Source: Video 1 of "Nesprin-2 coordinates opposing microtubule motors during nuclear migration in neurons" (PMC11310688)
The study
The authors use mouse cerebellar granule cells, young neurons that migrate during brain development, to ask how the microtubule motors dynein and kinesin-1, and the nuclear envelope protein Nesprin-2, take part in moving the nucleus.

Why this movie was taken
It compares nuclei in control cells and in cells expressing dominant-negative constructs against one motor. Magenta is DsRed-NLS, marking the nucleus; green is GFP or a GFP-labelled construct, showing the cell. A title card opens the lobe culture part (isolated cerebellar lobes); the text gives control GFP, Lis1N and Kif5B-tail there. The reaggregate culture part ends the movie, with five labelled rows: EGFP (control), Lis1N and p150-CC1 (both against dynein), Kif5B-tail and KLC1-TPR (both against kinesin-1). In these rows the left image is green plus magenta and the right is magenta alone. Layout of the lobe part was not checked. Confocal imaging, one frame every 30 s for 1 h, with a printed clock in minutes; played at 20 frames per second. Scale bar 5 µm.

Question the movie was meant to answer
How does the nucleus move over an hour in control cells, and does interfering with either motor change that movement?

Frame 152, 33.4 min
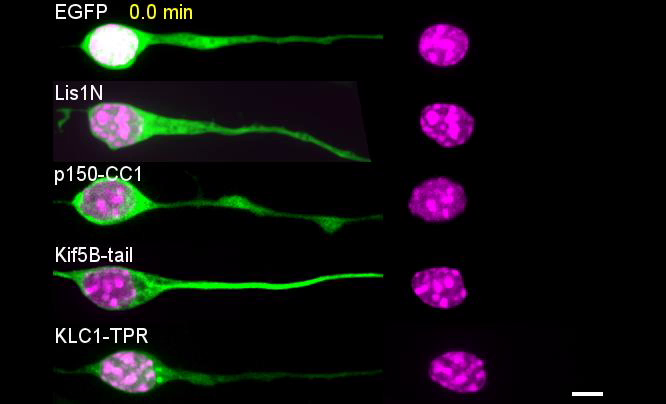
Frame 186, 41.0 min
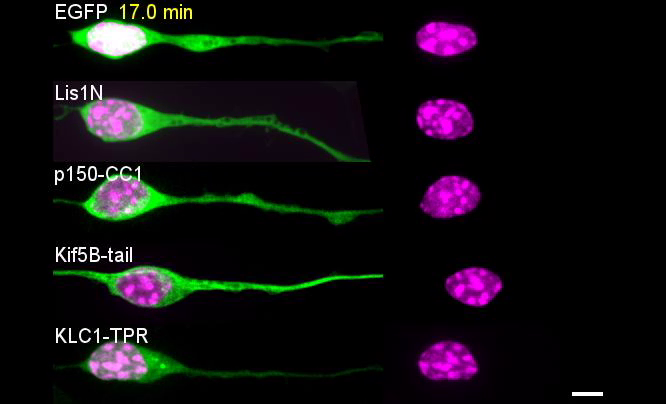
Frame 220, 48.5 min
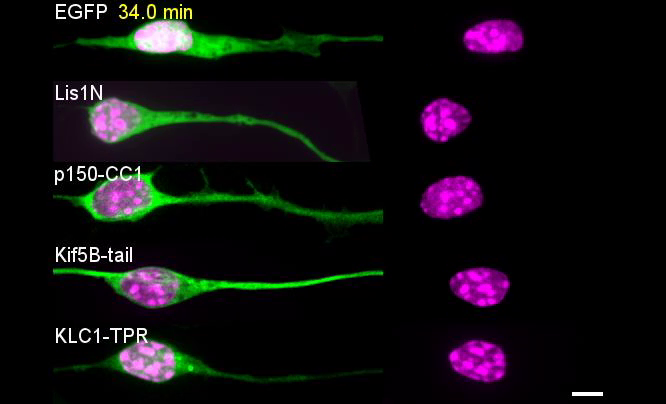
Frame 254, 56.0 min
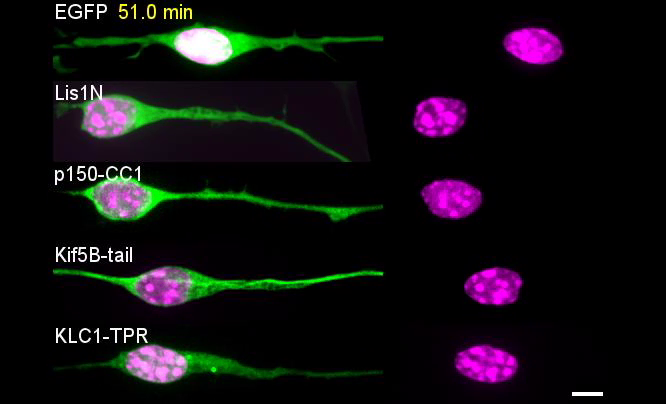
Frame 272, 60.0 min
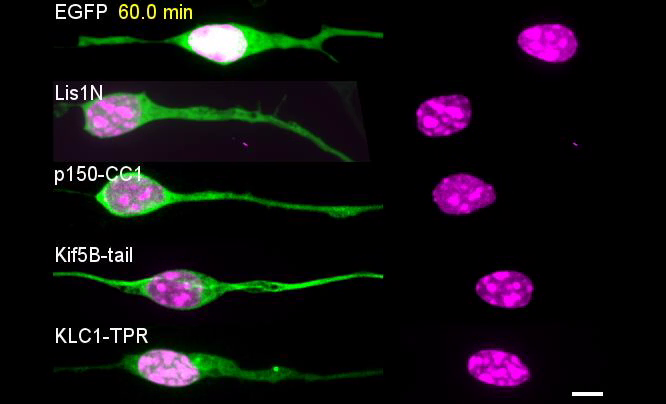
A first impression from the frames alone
KLC1-TPR punctum shuttles about 10 µm in both directions, independently of the nucleus. Seen: a bright punctum sits just ahead of the nucleus, runs out by 25 min, returns, is far down the process at 44.5 min, is back within about 1.5 min, and is far out again at 56–60 min. Established: the TPR domain binds cargo adaptors, and a fast return fits motor transport better than diffusion. Inference: it could mark an organelle that still has active motors, with dynein a candidate for the runs in one direction. Its outward trips overlap nuclear pauses or slips, so competition for shared tracks or motors is possible. The return looks too fast for typical centrosome movement, but its identity is unknown.

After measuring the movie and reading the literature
Bright dot shuttles ahead of the nucleus
In the one neuron shown making a fragment meant to block the motor kinesin-1, a single bright green dot made four trips ahead of the nucleus, up to about 16 micrometres, and came back from three; what the dot is and what moves it are untested.

What is untested comes first: no organelle marker, no motor perturbation of the dot, 30-s sampling and a single cell, so neither the dot's identity nor its motors can be settled here.

What is seen: the one neuron shown expressing the cargo-binding part of kinesin light chain (KLC1-TPR) contains a bright green dot. It hugs the nuclear front for about 20 min, then makes four trips of more than 7 µm: at 25 min, 39.5 min, 43-46 min (16 µm out) and from 53 min to the end. It returns from three; two exceed 7 µm in a single frame. The return from 15.5 to 5.4 µm takes 1.5 min, as the first reader said. The fastest step is 8.75 µm in 30 s.

One particle is the best reading: in 79 frames from 21 min there is one far dot in 58, none in 21 and never two, and the main trip can be followed by eye in the thin shaft. The first reader missed a second spot that stays at the nuclear front.

After 21 min the dot's steps do not correlate with the nucleus (-0.01). The nucleus drifted back during two of four trips, but advanced at four of six outward jumps, and the 3-min correlation is inside its null. Competition for tracks or motors is not supported, with little power.

Motor transport is likeliest (about 65%, inferred): long consecutive steps, reversals, heavy-tailed steps and no matching shape change in the main trip. Against it, mean squared displacement is near linear or plateaus rather than ballistic, and after 53 min the dot lies in or beside a moving swelling. An unattached aggregate remains possible (25%). An isolated-spot test also scored 23 of 121 EGFP frames, not inspected one by one, so I do not claim the dot is specific to KLC1-TPR. No magenta signal argues against a DsRed-filled lysosome.

The source paper uses KLC1-TPR only for nuclear displacement and does not mention the dot; this nucleus advanced 6.3 µm, unlike the flat plotted trace, so inhibition of kinesin-1 in this cell is not shown. The nearest opened result is the paper's own bidirectional peroxisome runs in these neurons. KLC TPR domains bind adaptors and organelles use several motors, so this is an unreported but ordinary observation, n = 1 cell.

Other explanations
1. Unattached GFP aggregate moved by flow or diffusion, about 25%. For: MSD shape above; from 53 min the spot lies in or beside a moving swelling. Against: the 43-46 min trip has no matching swelling; the 8.75 µm step is 4 standard deviations of the step distribution.
2. Different puncta blinking in and out, about 5%. For: 21 of 79 frames have no far spot (it is then near the soma in the track), and two excursions are one frame long. Against: never two far spots.
3. Centrosome, about 3%. Against: speed; a separate perinuclear spot is the better candidate (inference).
4. Autofluorescent or DsRed-filled lysosome, a few percent. Against: no magenta at the spot, though display scaling could hide weak signal.
5. Competition with the nucleus for tracks or motors (compatible with the main reading): backward nuclear drift in 2 of 4 excursions, advance at 4 of 6 outward jumps, correlation inside the null. Not supported, not excluded.

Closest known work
Nearest opened: PMC11310688 (source). Same: granule cells, 30-s frames, bidirectional organelle runs in soma and leading process. Differs: engineered peroxisomes coupled to Nesprin-2 SR48. Left as new: only that a spot in one KLC1-TPR cell does something similar without a coupling drug.
PMC5450233 (opened, passages): KLC TPR binds W-acidic motifs of adaptors including SKIP, calsyntenin-1 and nesprin-2; KLC2-TPR competes with KHC for SKIP. Supports TPR on cargo in principle; not migrating neurons.
PMC9452499 (opened, passages): most organelles move bidirectionally; ARL8 links lysosomes to kinesin-1, kinesin-3 and dynein. No TPR fragment.
PMC11423817 (abstract only): dense-core vesicle transport in C. elegans klc mutants; loss of function, other organism.
Wu et al. 2018, cited for the constructs, was not found; a guessed id (PMC5868998) opened an unrelated paper. Whether it shows KLC1-TPR puncta is unchecked.

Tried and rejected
- Coupling to nuclear pauses or slips: correlation inside the circular-shift null; signs mixed.
- Directed motion from MSD: not shown; curves look diffusive or confined.
- Spot count across rows was not specific: Kif5B-tail filaments scored 121/121 frames. A stricter isolated-spot test gave KLC1-TPR 59/121, p150-CC1 0/121, EGFP 23/121. The 23 EGFP hits count against the spot being unique to KLC1-TPR and were not inspected individually; sampled EGFP frames show swellings, no compact dot. Lis1N and Kif5B-tail were not put through the stricter test.
- Foremost-spot tracking in Video 8 jumped between peroxisomes; step sizes not used.
- The two tracks coincide in some frames before 18 min, so early positions and the 0.53 correlation are less certain.

